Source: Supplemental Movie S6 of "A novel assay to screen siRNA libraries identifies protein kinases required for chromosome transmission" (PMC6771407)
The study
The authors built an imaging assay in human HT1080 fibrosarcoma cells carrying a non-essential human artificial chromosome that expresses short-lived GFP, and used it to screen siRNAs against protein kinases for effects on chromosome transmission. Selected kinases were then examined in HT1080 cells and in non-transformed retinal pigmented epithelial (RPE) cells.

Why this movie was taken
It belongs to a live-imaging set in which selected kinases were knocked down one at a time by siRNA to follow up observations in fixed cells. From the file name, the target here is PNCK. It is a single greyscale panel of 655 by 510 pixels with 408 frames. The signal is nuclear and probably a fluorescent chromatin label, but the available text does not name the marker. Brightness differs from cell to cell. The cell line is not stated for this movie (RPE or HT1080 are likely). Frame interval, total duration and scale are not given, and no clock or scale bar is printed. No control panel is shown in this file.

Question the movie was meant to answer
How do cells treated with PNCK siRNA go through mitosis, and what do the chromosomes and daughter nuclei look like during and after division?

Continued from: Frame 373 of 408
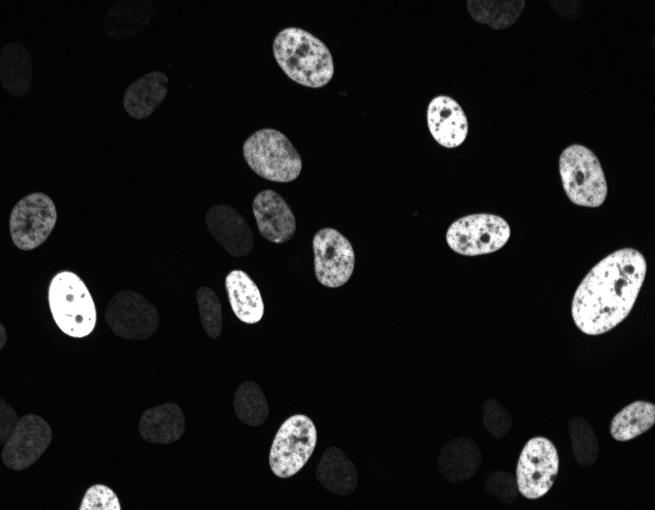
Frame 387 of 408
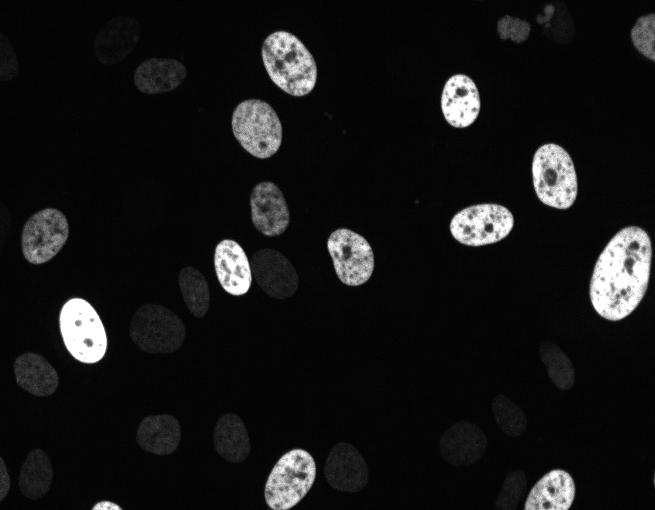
The cell at the upper edge goes from a coarse, still-rounded nucleus to chromosome separation in roughly ten frames, so entry and anaphase again proceed without a long arrest under PNCK siRNA. By 378 its chromatin is a ragged cluster with projecting arms, probably after envelope breakdown. At 380–382 it is an elongated plate with arms on both sides, and at 383 two sister sets of chromosomes stand apart. The upper set then slips out of view, and the lower becomes a lobed mass by 387 as its chromatin begins to decondense.

At 386–387 a group of smooth, round bodies of unequal size appears beside it and overlaps a dim interphase nucleus. They enter about two nuclear widths along the edge from where the other sister set left one frame before, too far for that set to have moved at the pace of these cells, and they lack chromosome arms. They are more likely chromatin fragments or apoptotic bodies from another cell than segregation errors of this one, though their origin is out of view.

The small lower-right nuclei stay smooth and spread apart. Elsewhere, a dim cell slips past two brighter neighbours without their nuclei merging.

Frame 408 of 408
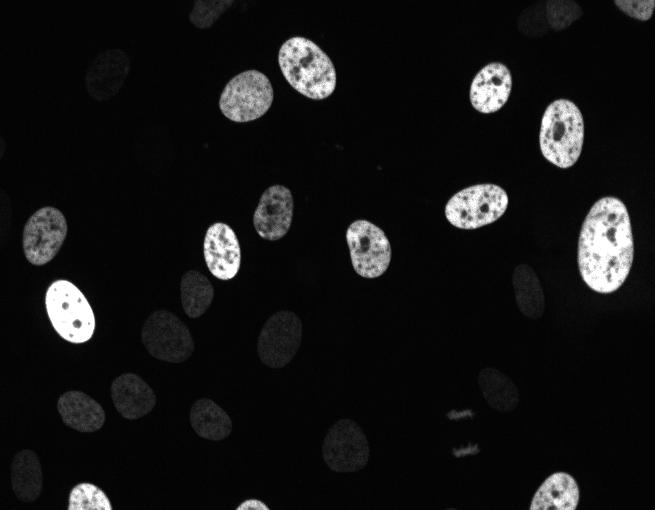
A dim cell above the bright lower-right nucleus goes from a rounded nucleus, already grainy at 401–402, to anaphase by the last frame, another entry without arrest under PNCK siRNA. Its chromosomes are a loose ring at 403 and a ragged, edge-on plate with protruding arms by 404–406. At 407 the plate splits into two close rows, and by 408 two parallel sister sets stand far apart, as expected once the checkpoint is satisfied and cohesion is lost. No laggard or bridge is visible between them, but the movie ends before its daughter nuclei form.

The visible daughter of the upper-edge division becomes a smooth, angular single nucleus by 397 with no micronucleus beside it. The round bodies lie over the neighbouring dim nucleus from 388 to 391, one large and one or two tiny, then move off through the upper edge by 394, so they shift against that nucleus and are probably not inside it.

A dim upper-left nucleus is dented at its rim at 397–399, encloses a curved void at 400–406 and stretches as its cell crawls out of view, so this is probably a deep, force-driven envelope fold. Overall, the followed cells divide promptly without a clear segregation error, but a subtle PNCK effect cannot be excluded.

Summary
These human cells copy their genome in interphase, then condense it, attach it to a spindle and divide it between two re-formed nuclei. The nuclear signal, probably chromatin, shows only the DNA side of this; spindle, envelope and cell borders are inferred. A dim cell at the right edge divides first (grainy at 11–12, sisters apart at 21), another separates at 95, and five more between 114 and 149. After a lull (about 155–220), divisions resume, with sisters first apart at 229, 237, 252, 269, 309, 325, 331, 365, 383 and 407–408; two more, at the lower edge around 236 and the upper edge around 339, are mostly out of view. A typical cell goes from grainy prophase chromatin through a ragged cluster or rosette and a plate to separated sister sets. Release of the chromosomes to separation takes 4–9 frames (median 6 in 17 cells). The daughter chromatin then swells, dims and smooths over about 5–15 frames, as expected when it decondenses inside new envelopes, and the sisters often draw together before they crawl apart. Between divisions, nuclei notch, stretch and recover (172–225, 278–304), which suggests compliant envelopes yielding to migration forces. No intact cell is seen to die, though round chromatin-like bodies drift in at 386–393.

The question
The movie answers this partly. Under PNCK siRNA, the followed cells condense, align and separate their chromosomes without prolonged arrest: 88–98, 105–119, 223–233, 229–241, 263–272, 301–315, 321–337 and 401–408 show this best. The companion movie labelled NC, presumably the negative control and with the same frame count, gives the same pace: 5–10 frames, median 6, in six divisions. If both were filmed at one frame interval, PNCK siRNA causes no obvious mitotic delay here. I saw no definite bridge, laggard or new micronucleus. Daughters are usually paired and similar. Some are indented at first; several round out (259, 339), while one nucleus, probably a daughter of the first division, is lobed at 33–44 and stays concave long afterwards. The round bodies at 386–393 are probably not part of the upper-edge division. Dim label, a single plane and cells leaving the field could hide small defects. Few divisions, no time scale and no proof of knockdown mean a subtle PNCK effect remains open.

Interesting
1. The deeply bilobed nucleus keeps its cleft for about 200 frames (98–297), yet forms one rosette (304), one plate (307) and two sister sets (309). Mitosis may reset a structural fold, or two nuclei may have pooled their chromosomes. I am confident of the sequence, not the cause. Lamin staining, chromosome counts and 3D imaging would test this.

2. Rosettes give way to edge-on plates (13–17, 304–307, 325–327, 357–360), so spindles probably turn into the plane of the dish during alignment. In other cells, integrin-linked kinase connects cortical integrins to dynactin and orients the spindle relative to the substratum (PMC4323648). The NC movie shows the same change (its frames 197–199), so it probably does not depend on PNCK. I am moderately sure; a tilted view could mislead. Tubulin and cortical labels in 3D would show the rotation.

3. The large, very bright nucleus near the right edge never visibly divides (about 94–408), while many dim cells do. High marker expression, polyploidy or cell-cycle exit could explain this. Confidence is low because few such cells were followed. DNA content, p21 staining and longer tracking by brightness would test it.

